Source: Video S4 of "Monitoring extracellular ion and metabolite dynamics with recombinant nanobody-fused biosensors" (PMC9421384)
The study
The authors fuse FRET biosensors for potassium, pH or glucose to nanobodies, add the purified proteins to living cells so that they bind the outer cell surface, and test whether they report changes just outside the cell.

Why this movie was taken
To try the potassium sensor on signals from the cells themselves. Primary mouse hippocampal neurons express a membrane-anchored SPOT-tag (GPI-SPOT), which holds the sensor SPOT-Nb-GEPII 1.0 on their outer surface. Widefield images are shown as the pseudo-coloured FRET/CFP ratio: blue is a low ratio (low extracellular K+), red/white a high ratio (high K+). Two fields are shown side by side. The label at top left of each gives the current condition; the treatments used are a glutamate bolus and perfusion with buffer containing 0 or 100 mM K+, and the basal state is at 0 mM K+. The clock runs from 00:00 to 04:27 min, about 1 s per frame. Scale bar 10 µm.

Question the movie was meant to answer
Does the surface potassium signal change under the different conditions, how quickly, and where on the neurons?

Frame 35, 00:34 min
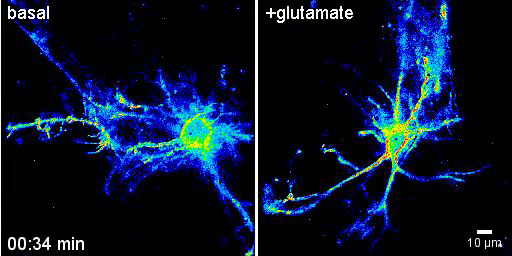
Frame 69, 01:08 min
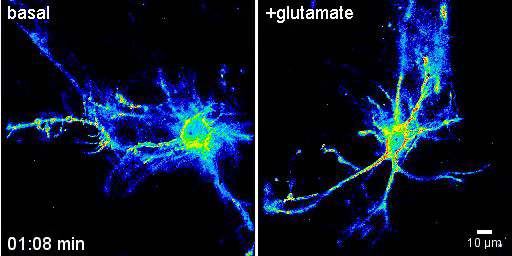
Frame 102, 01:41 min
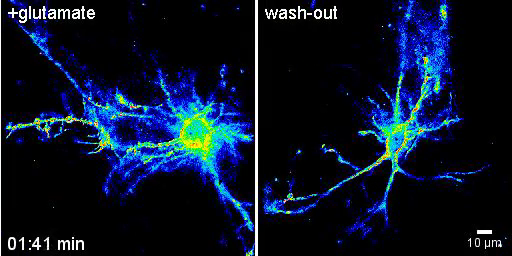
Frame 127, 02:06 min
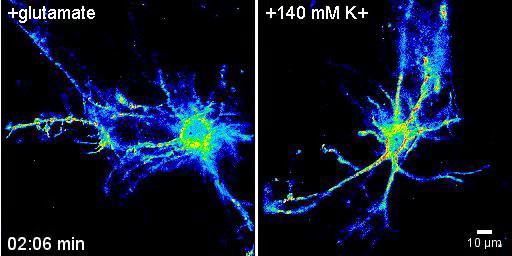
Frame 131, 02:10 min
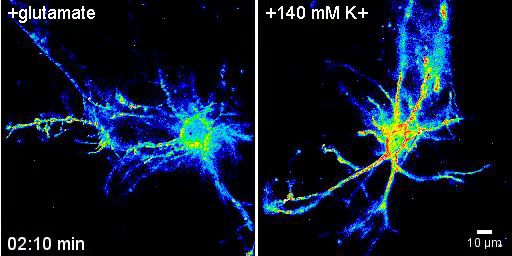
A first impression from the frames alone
The glutamate signal may be too long-lived for one neuron's K+ to supply in open fluid, especially around thin processes. In the frames, cell body and thin processes of each neuron rise together and stay raised for about 25-30 s, reaching about 10-22% of the later high-K+ response. Small ions diffuse at roughly 2 µm2 per ms, so K+ leaving a process about a micrometre wide disperses quickly. An illustrative estimate assumes about 140 mM internal K+, an 8 µm soma radius, a 1 µm process radius and a surface rise of 0.5 mM (the order implied by half-saturation near 3.5 mM). Sustaining that rise by efflux into free fluid would empty the soma in a few seconds and a thin process in under one second. With the free sensor's 0.4 mM affinity the soma could last tens of seconds, but thin processes still only a few seconds. If the signal is K+, the fluid is then probably filled by many stimulated cells, or the gap under the processes strongly restricts diffusion. Alternatives are K+ in the bolus itself, or a response that is not K+. This would change the reading from single-neuron efflux to a dish-wide pool or a solution effect.

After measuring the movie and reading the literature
Glutamate potassium signal may reflect shared still fluid
In two of two cultured neurons given glutamate in still fluid, the surface potassium sensor rose almost evenly from cell body to thin branches for about twenty seconds, which suits potassium shared with neighbours better than one cell's own release, although the source was not tested and the end was probably set by restarting the wash.

Glutamate depolarises neurons, so K+ leaves. The question is whose K+ a sensor fixed to one neuron sees. The tests that would settle this were not done by the authors and cannot be done here: receptor block, sparse culture, sensor on bare glass, a K+-blind sensor. The source is therefore inferred, from two neurons.

The rise is real in 2 of 2 neurons: 0.22-0.41 display units against at most 0.09 in quiet stretches. It is positive in 14 of 14 radius bands and 137 of 137 tiles. It is a hump, not a plateau: above half height 17-21 s, above 90% for 9-11 s.

Soma and processes move together. I asked when the later 100 K+ washout, a certain bath change, passes each band's glutamate peak. The answer spans 0.9 frames in the left neuron and 1.7 in the right, evenness within roughly 15-30%. Against it, left fractions vary from 0.143 to 0.192, more than sampling error. Nine of 11 detached patches also rise, but these may be dim parts of the same cell. Shared fluid predicts this pattern; even release predicts it too.

The end of the signal says less than the reader assumed. Flow was off during glutamate and restarted to clear K+. Figure 3D draws that restart at about 108 s, at the peak; the movie label comes at frame 136. The fall runs through the old baseline in both neurons. Its late part approaches the bath washout rate; its early part is slower. Washing probably ended it; the natural duration is unknown.

The reader's diffusion argument survives as an estimate. With this sensor's EC50 of 8.6 mM the rise is 1.4-2.4 mM, which in free fluid empties a soma in under 1 s and a thin process in about 0.1 s. But the shared pool fails in its simple form: every seeded neuron emptied into 1 mL gives 0.03 mM, and a thin layer needs most of their K+ unless affinity is nearer the purified 0.42 mM. Cell volumes are assumed and glia uncounted.

K+ in the bolus is unlikely: glutamate is 10 uM and vehicle did nothing. Trapped gaps and a partly non-K+ response stay open. 'Basal' is above the washed level in both neurons, perhaps leftover 5 mM K+ loading buffer (inferred).

The paper plots the even response and half-suggests spread, while writing 'efflux from individual neurons'. PMC8630794 stopped flow to prevent dilution. What remains new is a caution with numbers, of a familiar kind.

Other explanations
1. K+ held in narrow gaps under cells and processes, about 20%. For: eases the budget for one cell or many. Against: soma and thin bands agree within about a frame; thin gaps could still exchange in under a second, so it may add to the pool.
2. Bolus stirs residual K+ in the chamber, about 10%. For: loading in 5 mM K+ and only short perfusion; raised baseline in 2 of 2 neurons. Against: vehicle of equal volume did nothing in Figure 3C and in the same cell in 3D/E. No vehicle step is labelled for the right neuron.
3. Non-K+ response (pH, movement, focus), about 12%. For: no insensitive mutant or blocker; left dips near frames 29-32 and 45-50 look like handling. Against: vehicle null; the sister sensor TAv-GEPII was little affected by pH.
4. Efflux from the imaged neuron alone in free fluid, about 5%. Against: empties in 0.6-2.2 s at EC50 8.6 or 3.46 mM. For: at 0.42 mM a soma lasts 15 s, though a thin process only 2 s.
5. K+ salt in the glutamate stock, about 3%. Final glutamate is 10 uM, so an equimolar K+ salt gives 0.01 mM when mixed; gross contamination is not excluded.

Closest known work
NEAREST: PMC8630794 (opened, passages). Same lab and sensor family, TAv-GEPII on rat neurons. Same: perfusion stopped 'to prevent fast dilution of extracellular K+', glutamate raises the ratio, restarting perfusion reverses it. Differs: 500 uM-1 mM glutamate, EC50 3.46 mM, no source budget in the passages read. LEFT AS NEW: only the spatial match to a bath K+ change, the two-sided K+ budget, the raised baseline, and the label/figure timing mismatch.
PMC10567740 (opened, passages): kainate lowers internal K+ in hippocampal neurons; inside cells, under perfusion.
PMC12917146 (opened, passages): lipid-PEG-anchored extracellular GINKO2; stimulation-evoked K+ rises in slices.
PMC5681659 (opened, passages): purified GEPII 1.0 EC50 0.42 mM.
PMC11178854 (opened, passages): a change of a few mM outside barely alters internal K+ in brain tissue.
PMC9132042 (abstract only): K+ efflux through NMDA receptors makes local K+ hotspots.

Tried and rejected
Soma-to-process delay: none beyond 1-2 frames in 14 bands. Simple outward gradient: not found, since the left furthest band recovers to 0.183 and the right is flat to slightly lower at the end, but the left middle bands are lower. Natural return to baseline before washing: no knee seen, 2 of 2 neurons. Decline equal to bath washout: came out mixed, slower early. Detached patches: 9 of 11 rise, which does not separate neighbours from the same neuron. First matched-frame test had one-frame resolution on a steep curve and overstated agreement; redone with interpolation and bootstrap. Replicates: mmc6 has no fluorescence, mmc2 no glutamate. The reader's 3.5 mM half-saturation fits the sister TAv sensor, 3.46 mM; this paper gives 8.6 mM. Searches found no published K+ budget for such an experiment; they cover titles and abstracts only.

